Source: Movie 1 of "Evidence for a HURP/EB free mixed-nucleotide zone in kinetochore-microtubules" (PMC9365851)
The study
The authors use live imaging, purified proteins and modelling to study the microtubule-binding protein HURP on kinetochore fibres (K-fibres), the microtubule bundles that attach to kinetochores. In metaphase, sister kinetochores oscillate along the spindle axis while their K-fibres alternate between growth and shrinkage.

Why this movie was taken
It is part of the basic description of HURP in an otherwise untreated human hTERT-RPE1 cell (immortalised, non-transformed retinal pigment epithelium) in metaphase. Green is endogenously tagged EGFP-HURP, known to mark K-fibres near the chromosomes as "HURP stripes"; magenta is HaloTag-CENP-A, marking kinetochores. Spinning-disk imaging every 5 s for about 3 min; printed label "Z-stacks 4 x 0.5 µm". The left panel shows the whole spindle (scale bar 5 µm). Later a box and arrow lead to a narrow enlarged panel on the right (scale bar 1 µm), apparently one sister-kinetochore pair and its K-fibres. Both panels carry clocks. The file has more frames than time points, so frames may be held or the sequence replayed. A small colour bar is labelled "Time"; its use is not explained.

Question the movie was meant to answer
How is HURP distributed along K-fibres relative to the kinetochores as these move over time?

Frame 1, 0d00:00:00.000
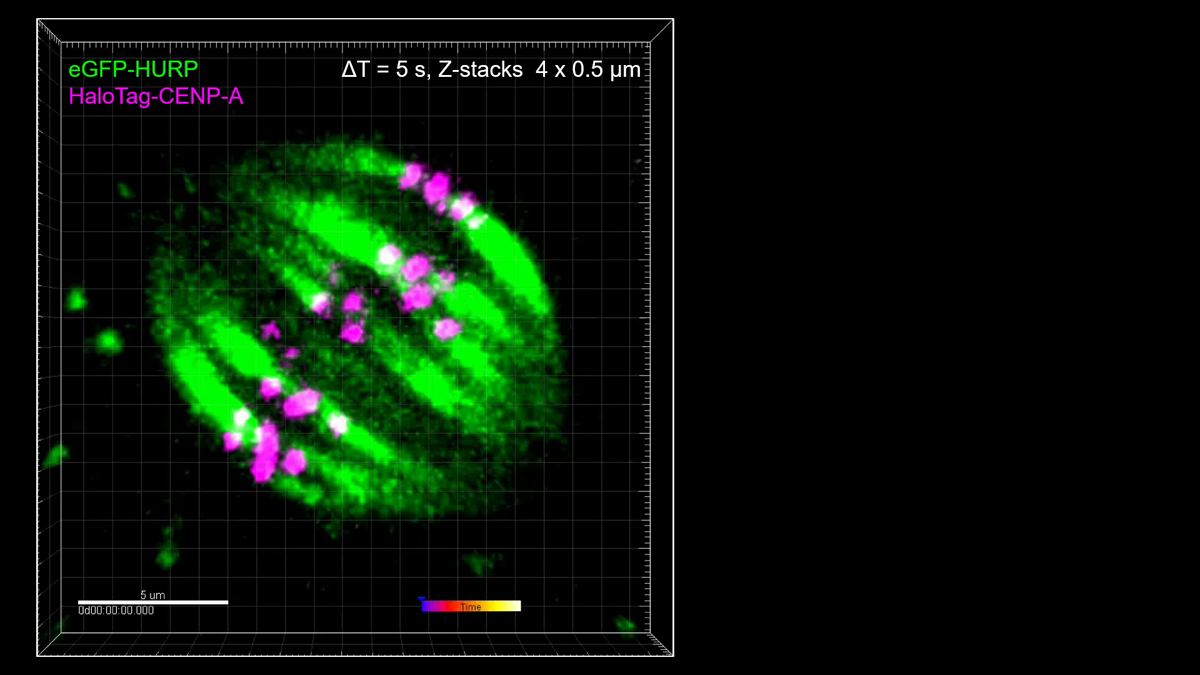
This is a metaphase spindle in which chromosomes are held between two poles by K-fibres, bundles of microtubules whose plus ends sit in the kinetochores. Sister kinetochores move together along the spindle axis. On balance, the leading sister's K-fibre shortens by losing tubulin at the kinetochore while the trailing sister's grows by adding it, although human K-fibres usually mix growing and shrinking microtubules (PMC4457160). Earlier work shows that HURP binds and stabilises K-fibres near chromosomes, where RanGTP frees it from importin-β. The movie asks whether HURP's stripe keeps a fixed relation to the moving kinetochore or changes as the fibre grows and shrinks.

The cell is in metaphase here, with CENP-A spots in a band across the spindle's middle and HURP stripes on both sides. HURP is concentrated on the few micrometres of fibre nearest the kinetochores and fades towards both poles, so it does not coat the whole fibre evenly. Stripes differ between fibres: in the outermost file of kinetochores, one half-spindle carries a strong stripe and the other a faint one. Some CENP-A spots overlap HURP, while others sit clear of it. This could reflect growing versus shrinking fibres, but the thin optical slab may also miss parts of fibres, and one frame cannot show direction. The strongest stripes look saturated, hiding any gradient within them.

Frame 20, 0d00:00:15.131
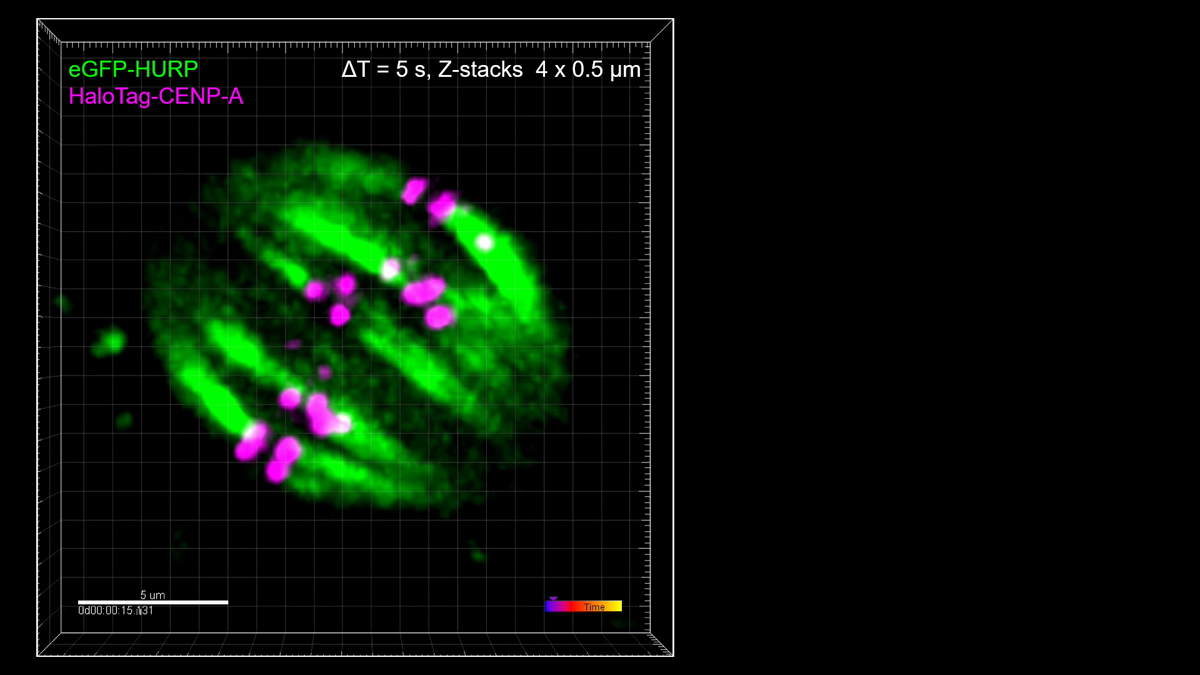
The kinetochores are already moving relative to their HURP stripes within 15 s, which suggests that K-fibre ends can grow or shrink without carrying a rigid HURP coat along. In the outermost file with the strong stripe, one CENP-A spot that began at the stripe's inner end travels steadily poleward and now lies well inside it. This fits a leading kinetochore on a shortening fibre, although neighbouring fibres may overlap in projection. At the opposite edge of the spindle, a kinetochore that overlapped its stripe shifts away from the pole behind it and now sits at the stripe's end. In the next file inward, another moves off the brightest HURP, leaving a dimmer stretch between. Both probably trail on growing fibres, whose newest lattice may not yet hold much HURP.

These displacements are only about 0.5–1 µm, and part is movement of the whole spindle. The HURP signal of the whole spindle also falls by about a tenth, probably mostly by bleaching. Stripes on the same side as the strong one, near the centre, fade by about a quarter, so those fibres may also be leaving the thin slab.

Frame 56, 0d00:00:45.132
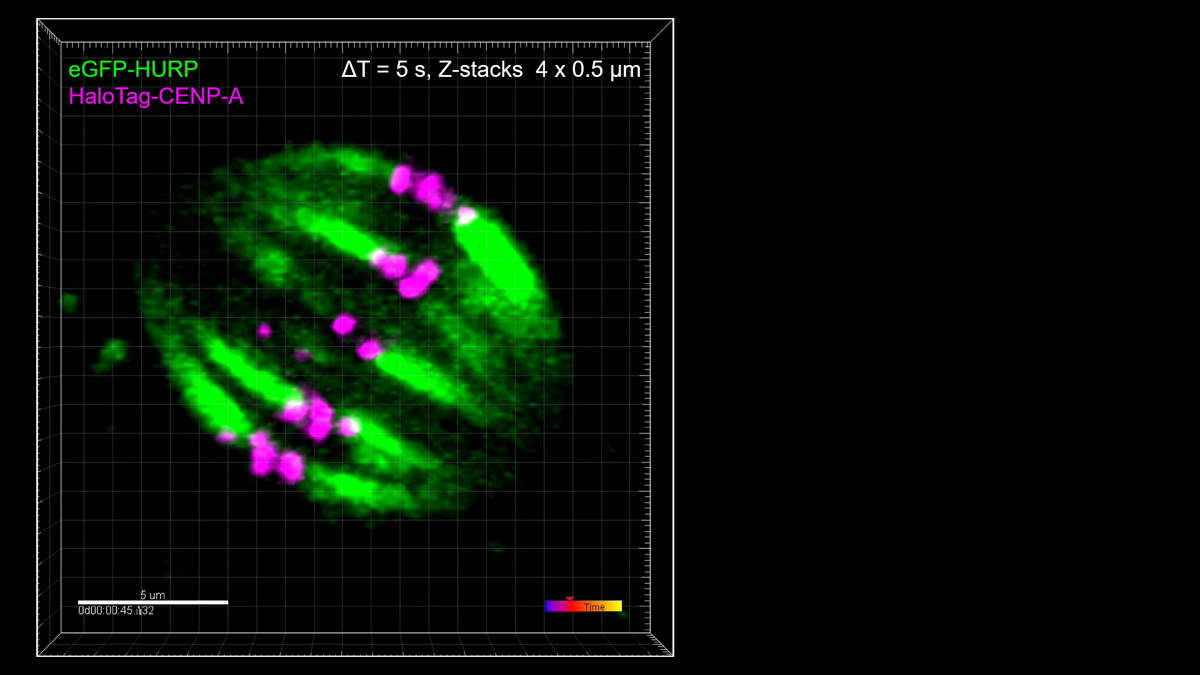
The kinetochores are oscillating, and the HURP gap at the fibre end depends on their travel. In the outermost file, the CENP-A spot deep in the strong stripe has reversed: it moved back about 1 µm towards the equator, mostly by 30 s, and now sits at the stripe's inner end. Its fibre probably switched from shrinking to growing.

Near the spindle centre, a sister pair turned at 15–20 s. One sister then moved towards a stripe it had been clear of and met its inner end by about 30–35 s. That stripe's end lay farther poleward by 40–45 s, as expected if a shortening fibre loses its HURP-poor tip and then HURP-covered lattice. The other sister left its own stripe behind, opening a HURP-poor stretch of about 2.4 µm by 40 s, probably new lattice not yet loaded. At the opposite edge, a kinetochore that overlapped HURP at 25–30 s moved away, also leaving a gap by 40 s.

One file inward, the dim stretch noted earlier is now bright although its kinetochore barely moved; HURP may have filled in, or another fibre entered the slab. Several CENP-A spots vanish, so not every sister can be followed.

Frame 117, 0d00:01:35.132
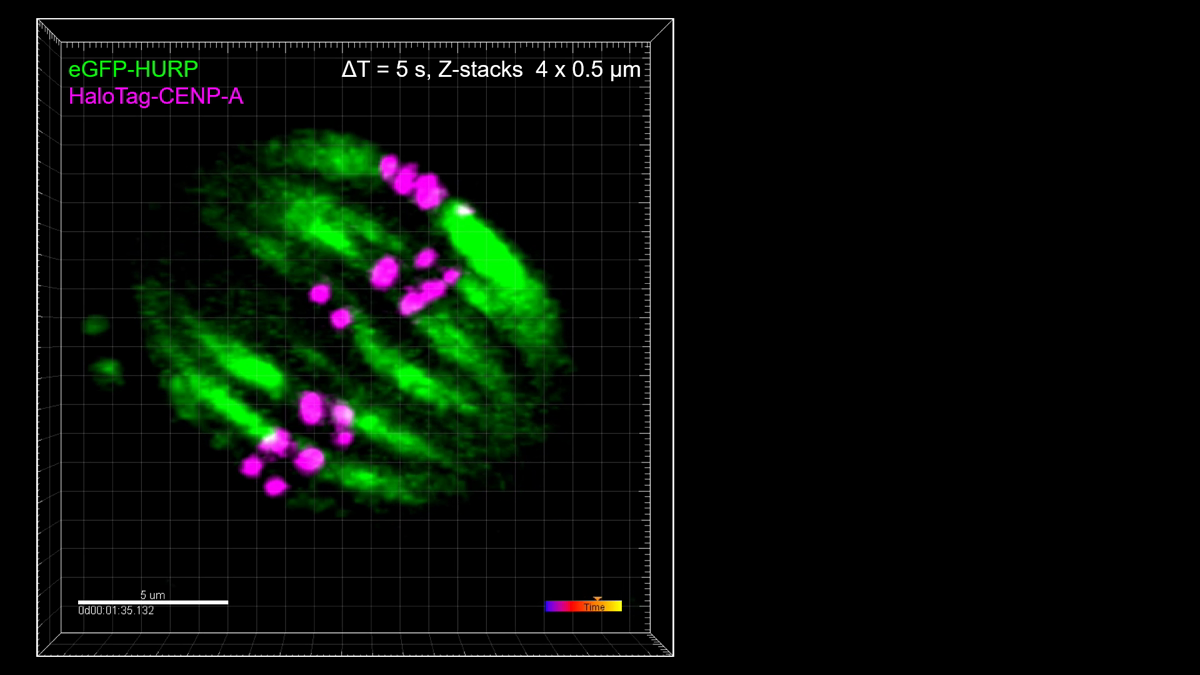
The K-fibres go through another half-oscillation, and HURP follows the growing end with a delay. The central pair, whose equator-side approach ended with one sister touching its stripe, is already turning: that sister backs off first by 50 s, and both then travel about 1.5–1.8 µm towards the opposite pole by 70 s. The trailing sister's bright stripe does not follow, so a HURP-poor gap opens to about 2 µm by 65 s. This is probably newly added lattice that HURP has not yet bound. The leading sister meanwhile touches a faint stripe at 70 s, then backs off while its sister lags, and the pair closes from about 1.4 to 0.7 µm by 85 s, as if the leading fibre switched first.

In the inner file near the opposite edge, a kinetochore runs into its stripe until 60 s, turns back, leaves the stripe's end by 85 s and shows a clear gap at 95 s, although neighbouring spots merge on the way.

Between about 65 and 90 s, dim HURP brightens in place on the central trailing fibre, up to about 1 µm from the paused kinetochore. It may be late loading, since the spindle's total HURP signal hardly changes then, but by 90–95 s the stripe's bright part dims, so focus drift could contribute.

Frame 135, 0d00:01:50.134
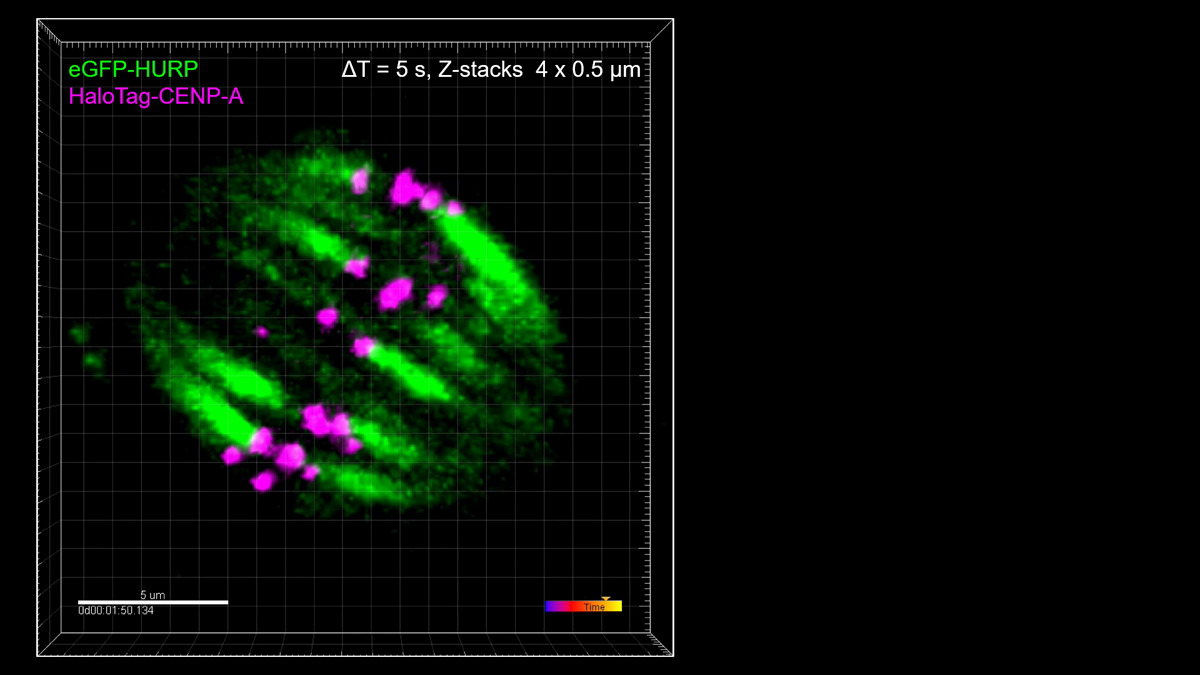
The central pair switches direction again, and the fibre that was growing now shrinks back to its HURP-rich part. The sister that trailed has become the leader. It moves more than its partner by 100 s and covers about 1.2 µm by 110 s, more than the spindle's drift. The partner follows less far, so the pair stretches from about 1.1 to 1.5 µm, as expected if the leader's fibre pulls first. The leader now abuts a bright stripe, probably because the dim end lattice depolymerised while HURP loaded behind it. That supports late loading, though focus could add to the brightening. The trailing sister faces no clear stripe, as expected for new, HURP-poor lattice.

Two kinetochores, in the outermost file with the strong stripe and the next file inward, move about 1 µm towards the other pole and meet HURP. These opposite directions argue against drift alone. Opposite the first, the strong stripe still ends at its kinetochore.

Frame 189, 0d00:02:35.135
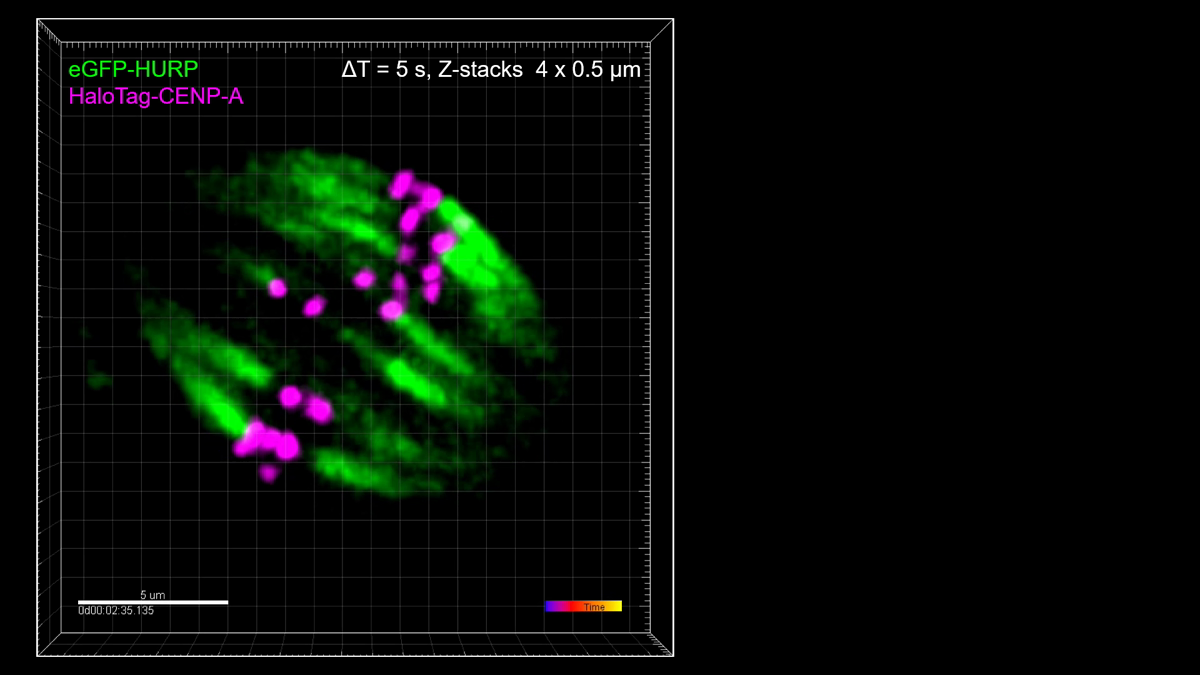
The central pair reverses once more, and its trailing fibre again lengthens ahead of its HURP. The sister that abutted the bright stripe leaves it by 125 s, and the pair travels about 2 µm towards the opposite pole by 155 s. The bright stripe's inner end shifts nearly 1 µm the other way, so about 3 µm now separates them. Growth at the kinetochore plus poleward flux of older, HURP-rich lattice would explain this, although spindle movement may add to it. Dim HURP partly fills the gap at 155 s, perhaps late loading. The leading sister reaches a faint stripe, as on a shortening fibre.

Other files repeat the cycle out of step. In the inner file near the opposite edge, a kinetochore meets its stripe by 140 s, then backs off, leaving a gap. In the outermost file, a kinetochore moves into the strong stripe while spots behind it follow, leaving the facing stripe. Several CENP-A spots appear abruptly by 155 s as that stripe changes shape, so chromosomes probably entered the slab; that remodelling is weak evidence about HURP.

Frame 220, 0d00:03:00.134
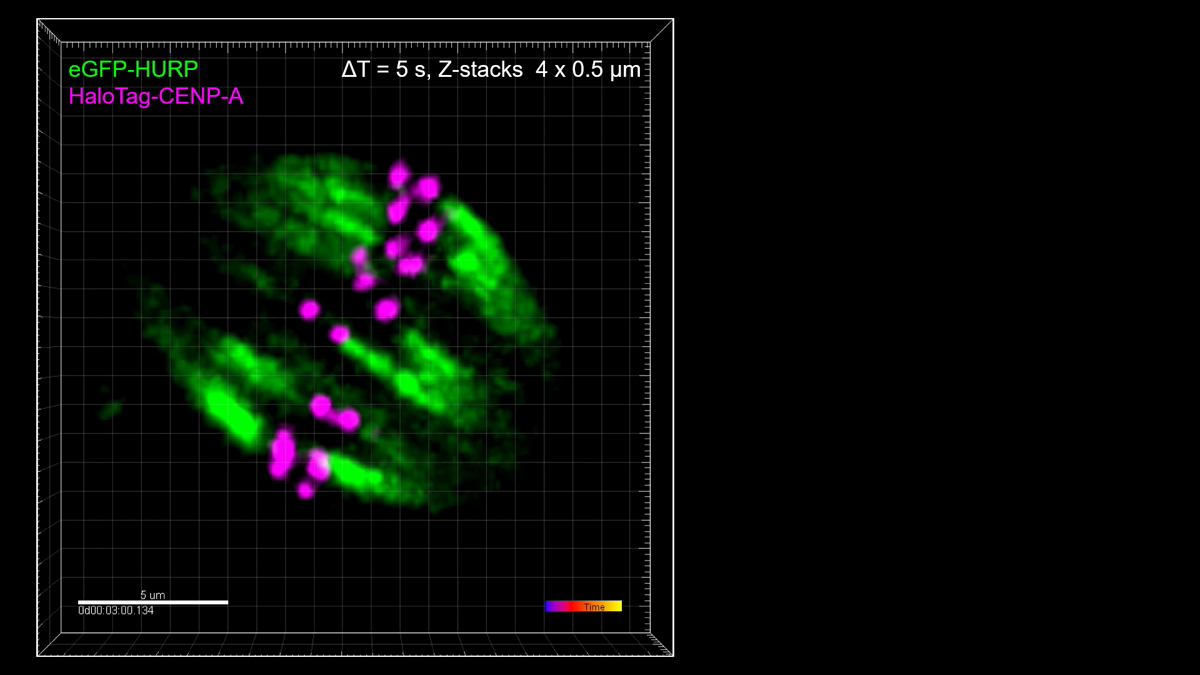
The central pair reverses again, and this time HURP visibly fills the fibre that had been growing before its kinetochore turns back along it. The former leader backs off first, by about 165 s, while its sister lags, so the pair closes from about 1.4 to 0.9 µm. Both then travel towards the opposite pole, and the pair stretches again to about 1.3 µm as the new leader pulls ahead.

The dim HURP ahead of that leader brightens almost in place, and the kinetochore abuts it by 180 s. This supports late loading on lattice already built, although the fibre may also have moved into the slab, since other stripes dim. Behind the pair, a gap of roughly 1 µm opens from the faint stripe, as expected on a newly growing fibre.

At the opposite edge, kinetochores leave one stripe and one meets the facing stripe by 175 s. In the outermost file, kinetochores draw away from the strong stripe, while the CENP-A spot inside it fades, probably leaving the slab. Spindle rotation may contribute, but the stripes shift less than the kinetochores.

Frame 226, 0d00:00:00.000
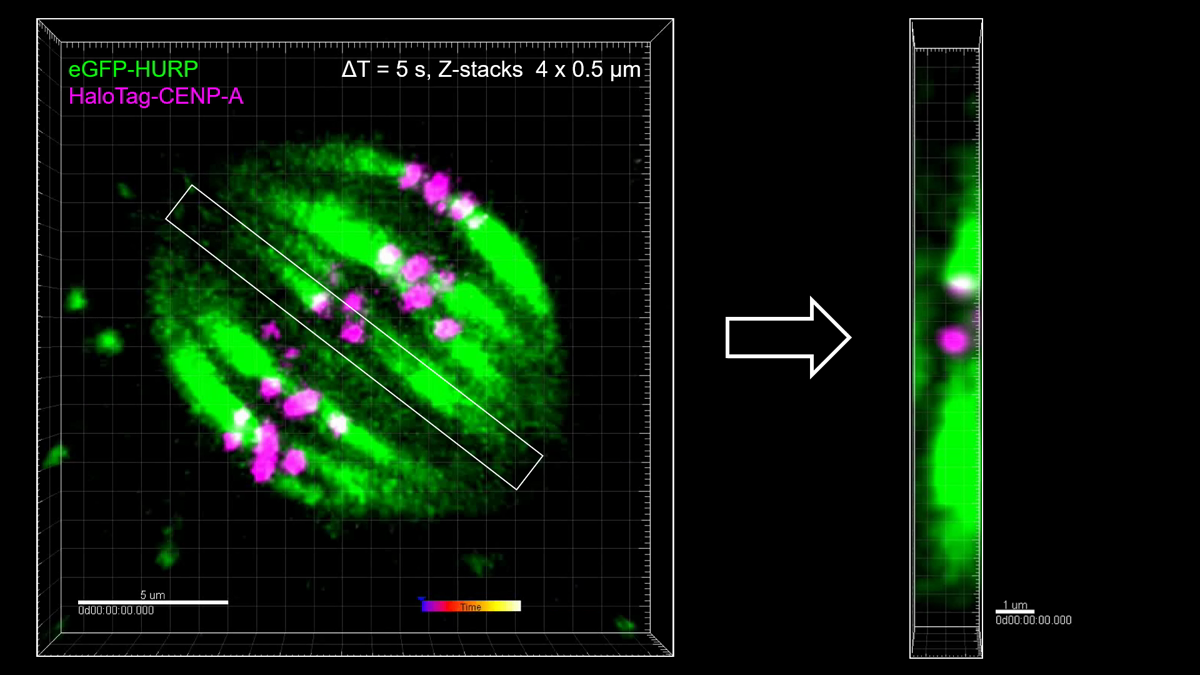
The clock has returned to zero, so the kinetochores' jump back and the stronger, broader HURP are not events in the cell: this is a replay of the same spindle, with a central sister pair singled out. The spindle looks as it did at the start of the first pass. HURP appears stronger than a moment ago because its signal fell by about 40% during that pass, probably mostly by bleaching with some focus drift, so slow dimming of a stripe is not by itself evidence that HURP left it.

The isolated pair shows HURP arranged differently on two K-fibres that end on the same chromosome. One sister overlaps the inner end of its stripe, while the other, about 1.5 µm away, faces a HURP-poor stretch before its fibre brightens, over roughly 1–2 µm. This is the pattern expected if the pair has been travelling towards the overlapping side, its leading fibre shortening to HURP-covered lattice while the trailing fibre added lattice not yet loaded.

A single time point cannot show direction. In the first pass, a central kinetochore soon moved towards a stripe it had been clear of; if it is this trailing sister, the pair is probably near a reversal. The overlap is partly blur and saturation.

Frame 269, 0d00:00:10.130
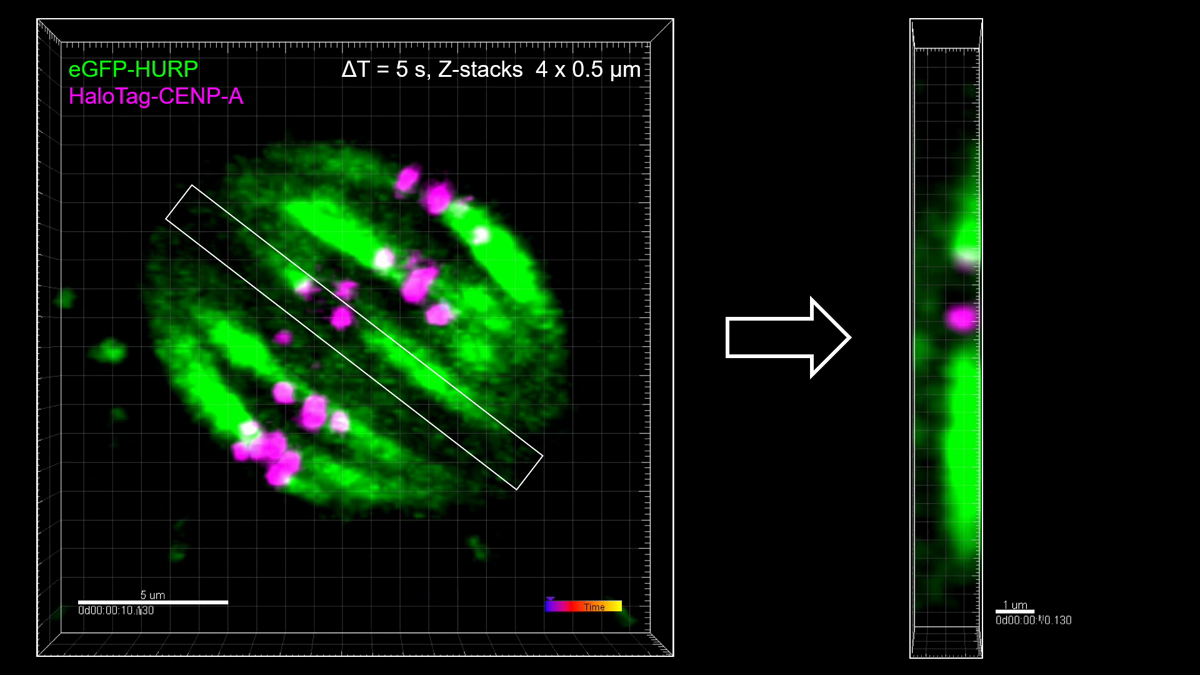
The singled-out pair is travelling towards the side where its leading kinetochore overlaps HURP, so its two K-fibres are probably in opposite phases. Both sisters move about 0.6–0.7 µm in 10 s, staying roughly 1.5 µm apart. The leading stripe's inner end retreats with its kinetochore, as expected if the fibre shortens by losing HURP-covered lattice at the kinetochore. That stripe also becomes fainter and shorter, which could be HURP loss or the fibre leaving the slab; the spindle as a whole dims by about a tenth, which accounts for only part of it.

The trailing kinetochore still faces a HURP-poor stretch of about 1 µm, which does not clearly widen because its stripe shifts the same way. Late loading could advance the inner end, but the far end shifts too, so the fibre or local spindle has probably moved as well.

Kinetochores near the edge opposite the strong stripe shift the other way by about 0.4 µm, arguing against uniform drift, though not rotation.

